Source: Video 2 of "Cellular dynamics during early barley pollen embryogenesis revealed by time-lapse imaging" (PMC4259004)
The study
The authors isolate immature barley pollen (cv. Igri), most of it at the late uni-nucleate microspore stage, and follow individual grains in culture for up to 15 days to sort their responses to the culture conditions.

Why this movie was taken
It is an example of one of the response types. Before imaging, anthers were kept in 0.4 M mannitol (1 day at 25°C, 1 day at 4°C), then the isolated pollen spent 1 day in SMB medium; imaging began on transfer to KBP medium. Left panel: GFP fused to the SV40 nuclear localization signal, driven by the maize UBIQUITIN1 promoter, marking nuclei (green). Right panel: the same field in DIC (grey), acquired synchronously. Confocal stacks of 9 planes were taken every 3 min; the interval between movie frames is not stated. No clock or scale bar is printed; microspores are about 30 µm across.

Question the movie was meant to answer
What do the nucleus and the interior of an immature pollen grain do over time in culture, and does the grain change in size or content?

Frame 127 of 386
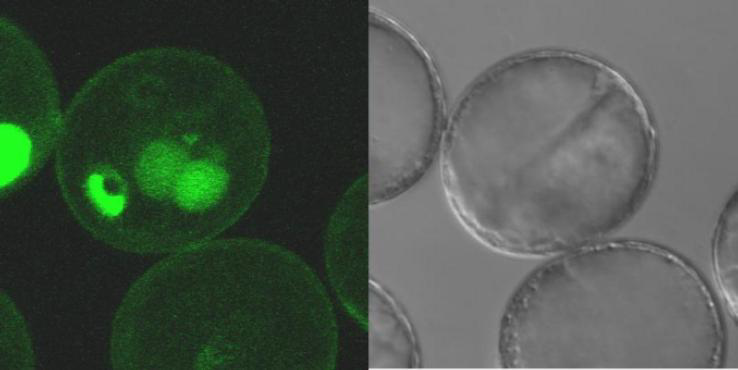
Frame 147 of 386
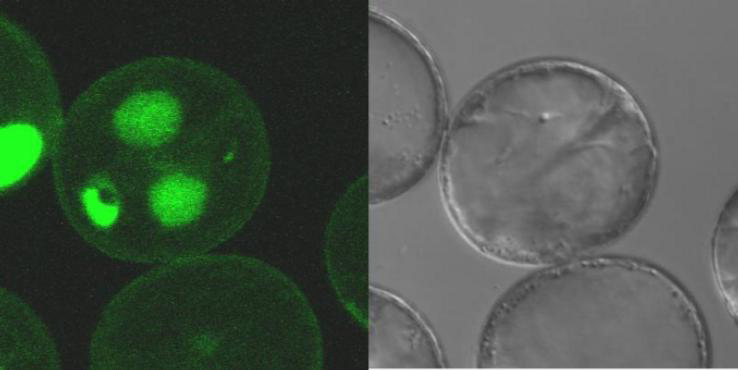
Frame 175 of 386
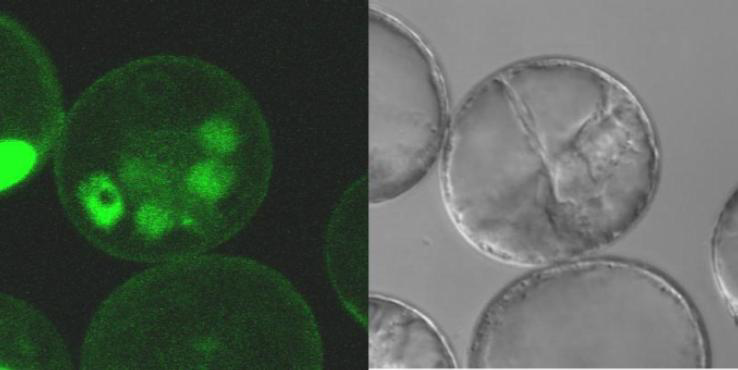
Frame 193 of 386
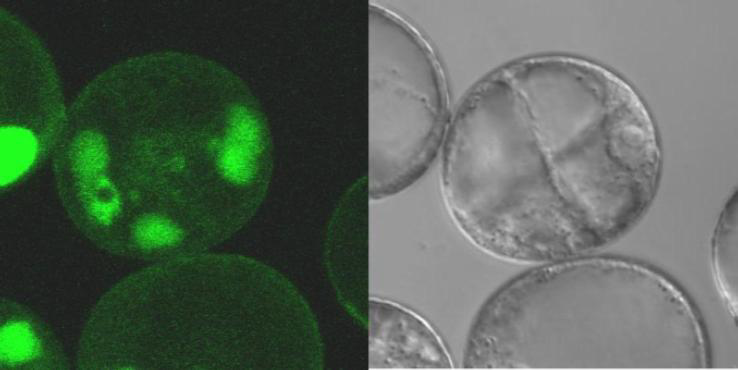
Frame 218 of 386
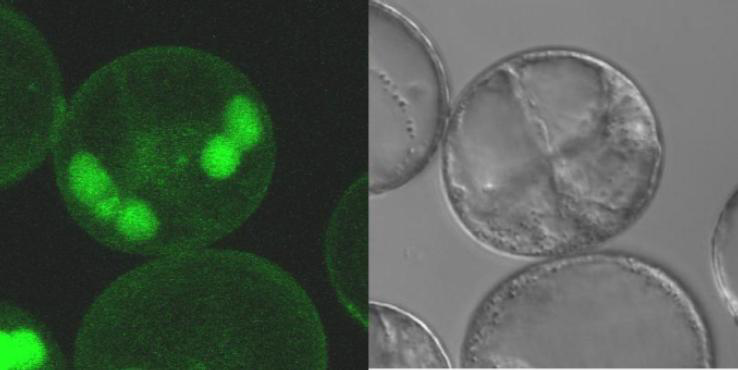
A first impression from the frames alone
The small nucleus abruptly loses its compartment while the large lineage is in mitosis, and never recovers it. Seen: a bright GFP-NLS cap on a dark sphere at 166 is replaced by 175 with patchy reporter filling the whole body around the sphere, inside a sharp outline (a single step at 169-170 in the notes). The vegetative-lineage nuclei have just dispersed and are reforming, and they recover bright import. This body does not: it only fades to a weak rim by 386. Established: an opened envelope releases NLS cargo. Inference: the envelope failed or opened inside a separate membrane-bound generative cell, perhaps through a mitotic signal it could not complete or through rupture of a strained nucleus. This may be how one of the two pollen cells drops out of the embryo.

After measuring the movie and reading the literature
"Failing small nucleus" is the pollen pore
The bright ring that suddenly fills with green at frames 169-170 is the germination pore of the pollen wall, labelled as such in the paper's own figure, and not a small nucleus losing its envelope.

The first reader saw a small nucleus beside the wall of the central grain open while the larger lineage divided, and proposed that this is how a generative cell drops out of the embryo. The visible event is real; the object is not a nucleus.

The event. Between frames 169 and 170, green signal that had formed a bright cap on one side of a dark centre fills the rest of the ring. The change inside a disk on the body is 25.2 against a median of 11.4, while the background and the rest of the grain do not jump, which excludes refocusing or a splice. The dim half gains about a third; the bright half was partly clipped, so I cannot say whether signal moved or was added.

The object. It is there at frame 1, when the grain has one nucleus, and that nucleus divides only at about frames 75-88, equally, into two. No generative cell exists for it to be. Figure 2 comes from this grain and labels the object "PA", pollen aperture, both as cap (E) and as filled ring (F). Fluorescent apertures appear in 4 of 5 other movies and are labelled PA in Figures 3-5; in Figures 4 and 5 the true generative-like nucleus is a different object away from the aperture.

The timing. Step 170 falls while the second set of daughter nuclei reforms. But this ring has three one-frame steps, at 49, 57 and 170, and the first two are in interphase. Mitosis I gave no such step, although a small green fragment left the ring at 84-86, so some link with dividing cytoplasm is not excluded. With one grain, coupling to mitosis is unsupported.

Other apertures. In 4 apertures tracked in movies 3-5 I found fading, not a comparable change of shape, over their first 35-45 frames. Those tracks are short and partly dim, so this is weak evidence of absence.

What the step might be (untested). Rice pores have layers beneath the operculum that join the annulus and form a closed compartment. Signal held in such a pocket, or in cytoplasm under the pore, could be redistributed when a vesicle merges or a barrier gives way. A plasma-membrane dye, a pectin or callose stain and an untransformed grain would decide.

Verdict: observation confirmed, interpretation not supported. The object is identified and both states are pictured in the source paper; only the abruptness goes unremarked. Low interest.

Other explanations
A) Generative nucleus with envelope failure (first reader): under 2%. For: NLS reporter, dark centre like a nucleolus, coincidence with mitosis II. Against: present before pollen mitosis I, symmetric division, PA label, like structures in 4 of 5 other movies. B) Vesicle or vacuole merging or rupturing under the aperture: about 15% as the mechanism, compatible with the aperture identity; two holes becoming one at 49 fits; no membrane marker tests it. C) Dividing cytoplasm pressing on the aperture, or dispersed mitotic reporter entering it: about 15%. For: timing of 170, and the fragment leaving the ring at 84-86 in mitosis I. Against: two of three steps are in interphase and mitosis I gave no fill. D) Focus or projection artefact: about 3%; surroundings do not change. E) Bleaching or leakage: may explain the later fading, as in movies 3-5, but cannot make a local one-frame gain.

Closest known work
Nearest: PMC4259004 (source, opened): same object, labelled aperture, both states pictured; what is left is only that the change is abrupt, in one grain. PMC11130342 (rice aperture, passages opened): pore with annulus, operculum and a closed compartment beneath; another species, no free-GFP dynamics. PMC4333807 (Brassica, passages opened): embryogenic microspores excrete material to the apoplast; electron microscopy, no aperture GFP. PMC4658426 and PMC6382338 (search summaries only, not opened): callose-rich layer under the intine on induction; no aperture reporter.

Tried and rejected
Focus shift, splice or duplicates at 169-170: none. Coupling to mitosis: fails for steps 49 and 57 and for mitosis I as a whole. Signal conservation as a test of redistribution: uninformative, because the cap is clipped before the step. Repeat of the step elsewhere: the aligned measure finds the known steps in the main movie; its outlier in movie 5 (0.52 at frame 4) is loss of brightness with ring shape kept, and that in movie 3 (0.20 at frame 8) is a clipped lens coming out of saturation; later outliers in movies 4 and 5 are at very low signal. First threshold segmentation was unstable and was dropped.

